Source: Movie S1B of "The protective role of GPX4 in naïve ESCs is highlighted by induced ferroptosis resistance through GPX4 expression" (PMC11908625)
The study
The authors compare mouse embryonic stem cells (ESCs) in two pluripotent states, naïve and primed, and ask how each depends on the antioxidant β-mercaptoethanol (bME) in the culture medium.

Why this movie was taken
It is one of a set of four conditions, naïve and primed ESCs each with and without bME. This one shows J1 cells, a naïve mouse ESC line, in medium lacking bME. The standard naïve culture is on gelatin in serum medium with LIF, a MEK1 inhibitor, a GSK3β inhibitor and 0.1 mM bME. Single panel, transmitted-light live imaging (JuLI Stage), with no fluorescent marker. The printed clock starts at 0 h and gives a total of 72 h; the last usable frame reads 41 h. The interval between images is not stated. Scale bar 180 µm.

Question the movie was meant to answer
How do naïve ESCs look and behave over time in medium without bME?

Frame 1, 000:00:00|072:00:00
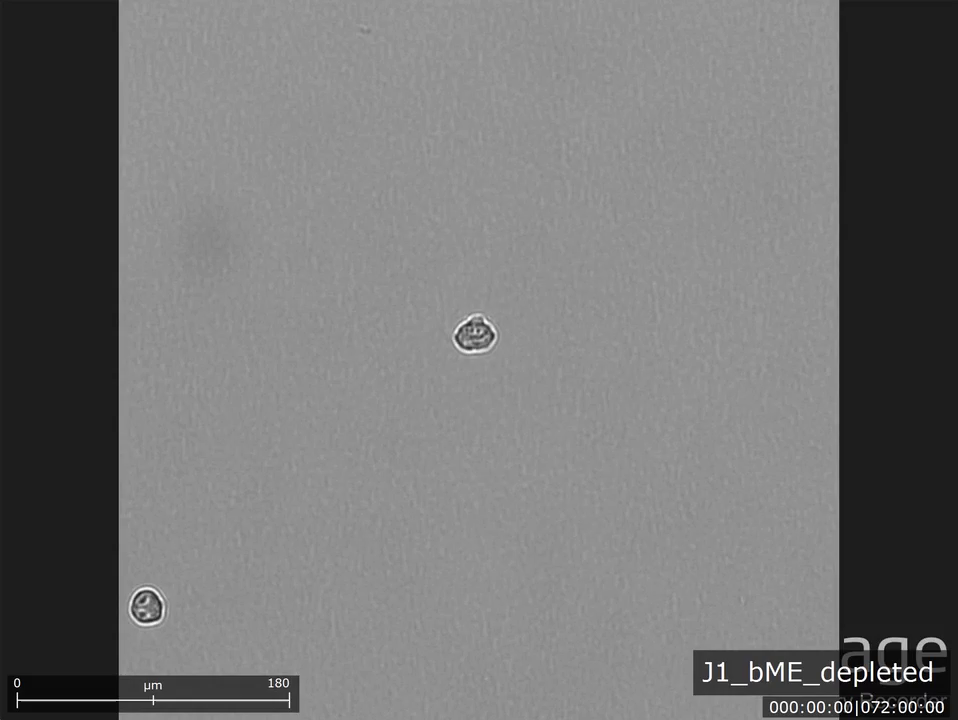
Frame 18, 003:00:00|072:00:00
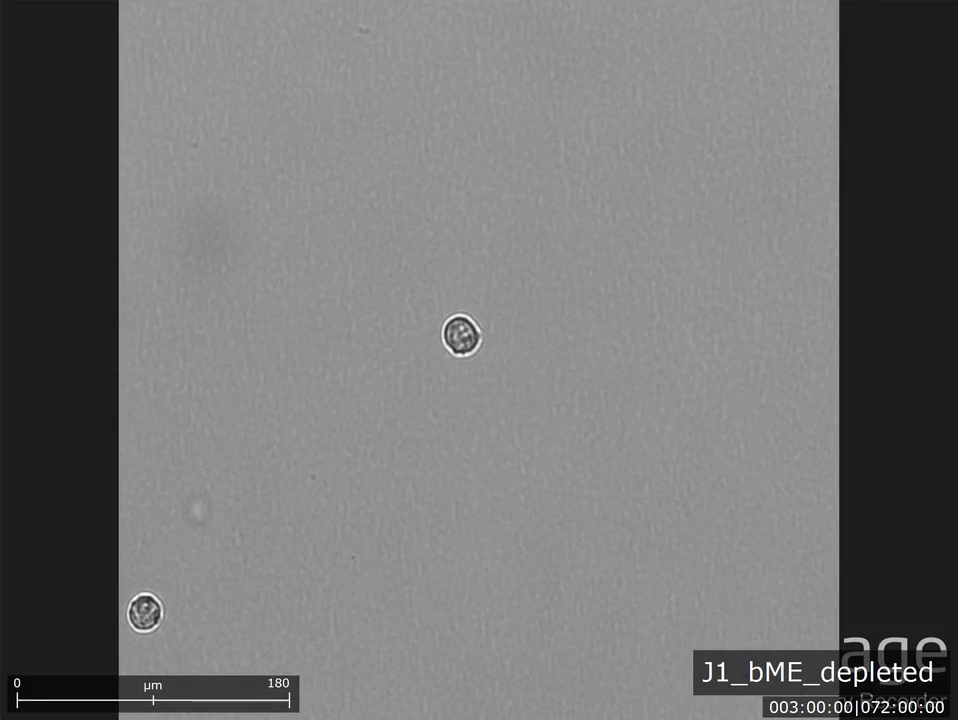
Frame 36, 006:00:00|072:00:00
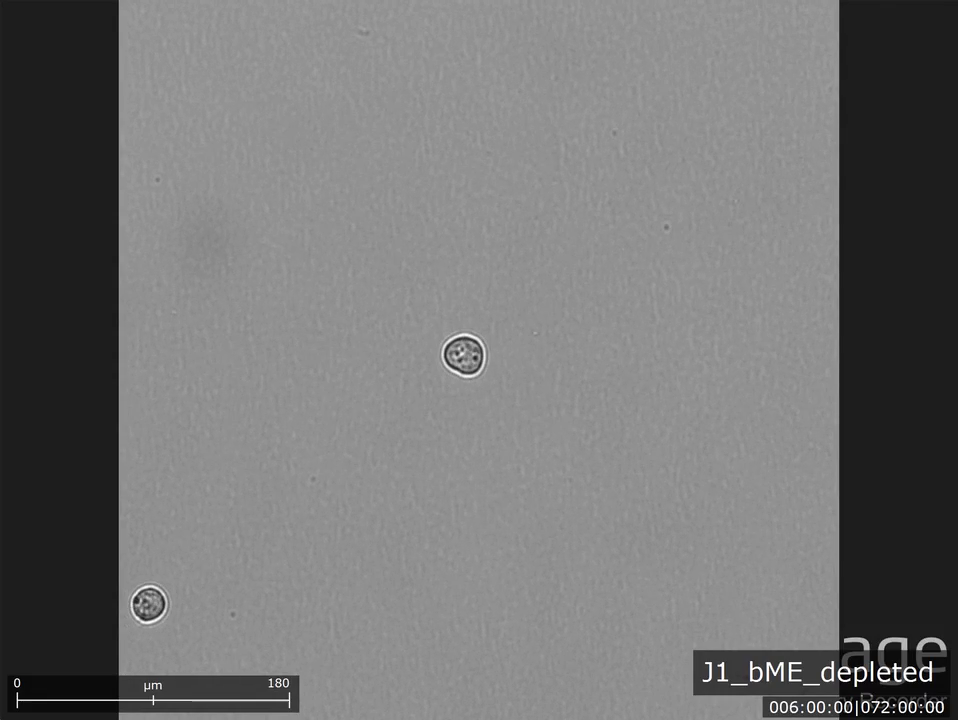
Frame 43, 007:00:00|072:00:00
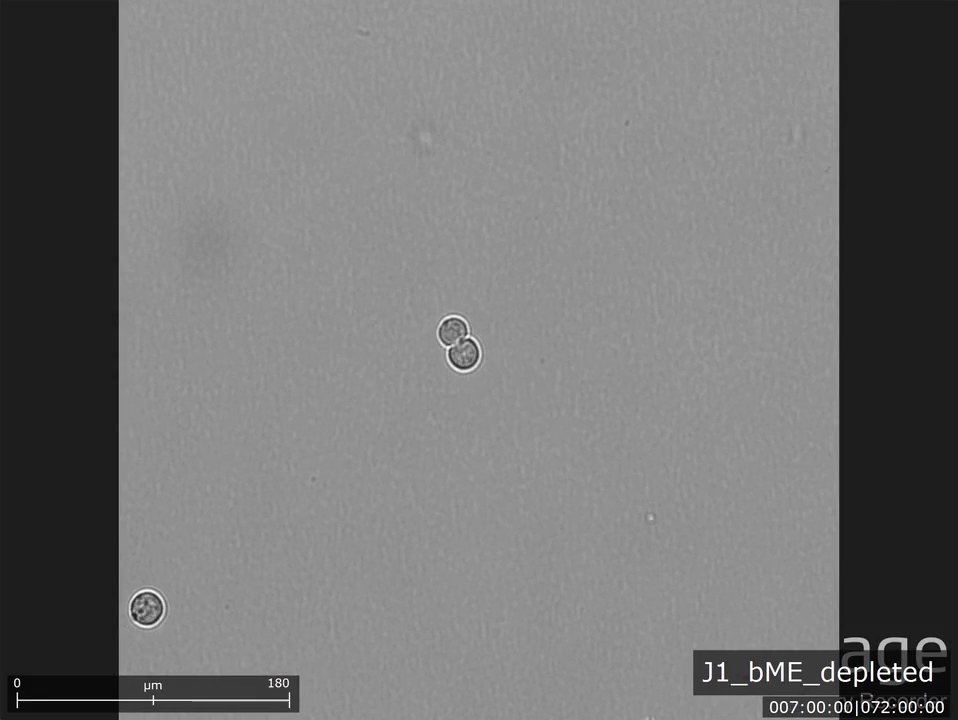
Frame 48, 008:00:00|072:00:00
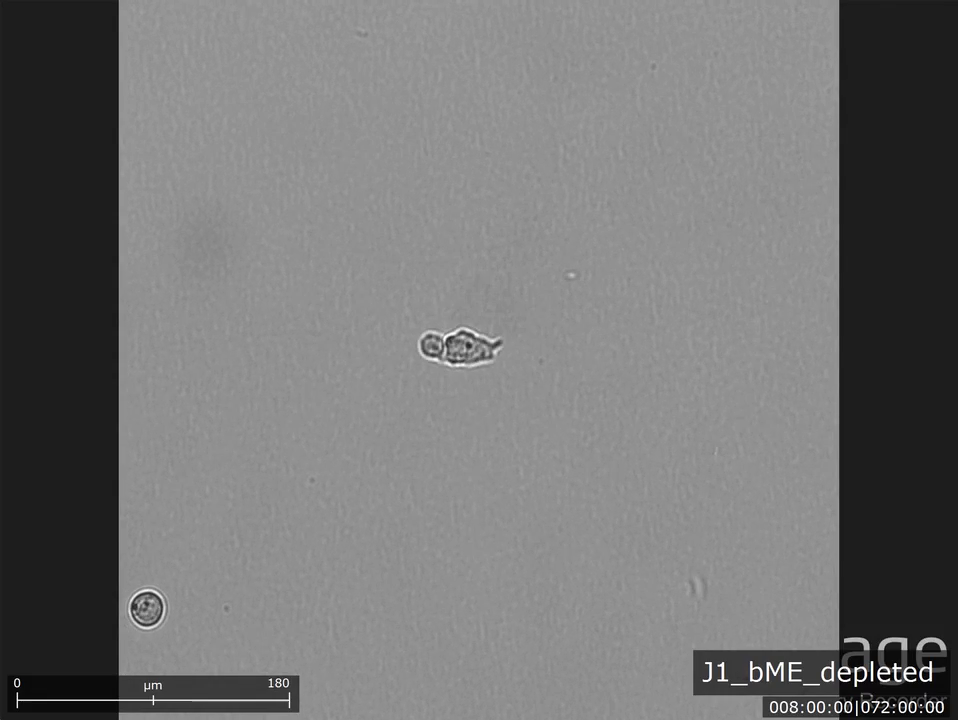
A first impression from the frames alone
Growth may keep a near-normal pace until an abrupt collapse, with no visible slowdown first. Seen: the founder's outline is about 23-25 µm across in the first hours, and its progeny form a teardrop about 54 by 38 µm at 28 h, roughly a threefold rise in projected area. The colony is compact and sharp-edged at 28 h, lumpy at 29 h, and split into lobes by 30-31 h. From the notes, supplemented colonies gained five- to eightfold by 41 h; if that growth were exponential, about 3- to 4-fold would be expected by 28 h. Inference: missing bME may not slow growth gradually but let cells run normally until a threshold is crossed, such as glutathione too low to hold back lipid peroxides. A cliff and a slow decline point to different control logic. Caveats: one lineage, and projected area mixes spreading with growth.

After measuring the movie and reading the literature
Colony without bME stalls before it collapses
One mouse stem-cell colony without bME kept pace with three control colonies until about 17 hours, then stopped gaining area for some 11 hours before falling apart, so the idea of normal growth right up to a cliff does not hold, and the paper's own growth curves already show slowed growth.

The first reader saw a naïve embryonic stem cell and its progeny grow about threefold without bME, then fall apart at 28-31 h, and proposed near-normal growth until a threshold is crossed. The tests this needs are growth against controls before collapse, cell-cycle length, and many colonies aligned to death with a redox reporter. The first came out against the claim late in the record, the second cannot be settled at hourly sampling, and the third cannot be run.

The description is sound. Area rose 3.1-fold by 26-28 h. The colony was compact at 28 h, lobed at 30 h and granular soon after, so 'abrupt' means two or three hourly images.

The comparison only half holds. Aligned to first division, the depleted colony was level with three controls for 9-11 h (2.30 times its starting area against 2.09, 2.65 and 2.19). That favours the reader up to about 17 h. It then stalled: at 15-17 h after division it stood at 2.12 against 2.78, 4.07 and 2.71, and at 18-20 h at 2.84 against 3.71, 4.46 and 3.95, in the same order at every threshold. On the clock, area was 1742 µm² at 17 h, 1284 at 23 h and 1761 at 28 h. Some of that fall is rounding up after spreading. So a visible slowdown came about 11 h before collapse, in one of one fully visible colony. A second, clipped colony grew less and was broken up at 24 h.

Limits: one lineage, different focus between movies, and one of three controls with an equal slope over 9-28 h. Control rounding recurs every 8-9 h; the depleted colony divided at 7 h and next clearly at 23-24 h, but a division at 16-19 h may have been missed, so I do not claim a longer cycle.

The source paper answers the population question. Figure 1E shows this very colony and an hourly area curve, n = 6, that is shallow from the first hours. Figure 6H repeats it, n = 3, with wild-type growth nearly flat without bME. The text calls this growth inhibition. Mean curves can hide single-colony cliffs, so a sharp end for each colony remains compatible.

Why area stalls is untested here. GPX4 overexpression restores growth without bME but also speeds growth with it. In liver cancer cells, cysteine shortage halts the cycle apart from ferroptosis (PMC11650723).

Conclusion: the collapse is real and expected; growth at normal pace right up to it is not supported.

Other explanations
1. Threshold cliff with unimpaired growth to the end (first reader), about 7%. For: sharp 28-31 h break-up; control-like growth to about 17 h; a possible missed division at 16-19 h would restore an 8-9 h rhythm. Against: stall at 17-28 h below 3 of 3 controls; early divergence in Figs 1E and 6H.
2. No real growth difference before death in this colony; the stall is shape change, lineage variation and focus bias, about 17%. For: n = 1 fully visible depleted colony; area fell by rounding; 9-28 h slope equals that of 1 of 3 controls. Against: late slope under half of the lowest control at all thresholds. This leaves the claim untested rather than true.
3. Segmentation or splice artefact producing the collapse, under 1%. Against: visible by eye in successive hourly images; no splice seen; order unchanged over three thresholds.

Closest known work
Nearest: PMC11908625 (source, opened): same cells, withdrawal and colony; reports growth inhibition plus ferroptosis at population level. Left over: only the timing within one colony (level with controls to about 17 h, then stalled for about 11 h before break-up), which is one lineage and not a finding.
PMC11650723 (opened): cysteine deprivation of mouse hepatocarcinoma cells gives G0/G1 arrest with low cyclin D1/D2; ferrostatin-1 prevents ferroptosis but does not restore growth. Same: thiol shortage slows growth apart from ferroptosis. Differs: cancer cells, cystine-free medium.
PMC9139961 (opened): in HeLa, methionine loss stops the cycle and prevents cystine-starvation ferroptosis, so continued cycling favours ferroptosis. Same: couples cycling and ferroptosis, mildly favouring the first reader. Differs: cells, medium, no single-colony time course.
Five searches returned no other study of mouse ESC growth after bME withdrawal.

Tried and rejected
First segmentation used a local background and glued the edge cell to the border; a second run failed; redone with a global background at three thresholds. My first reading, that the colony lags throughout, was narrowed after aligning colonies to their first division: it is level with controls until 9-11 h after division. A doubled cell cycle is not claimed, because a division at 16-19 h cannot be excluded. Absolute areas were not compared between movies because focus differs. The clipped control at bottom right was left out. Fig. 1E and 6H values were read by eye, not digitised.

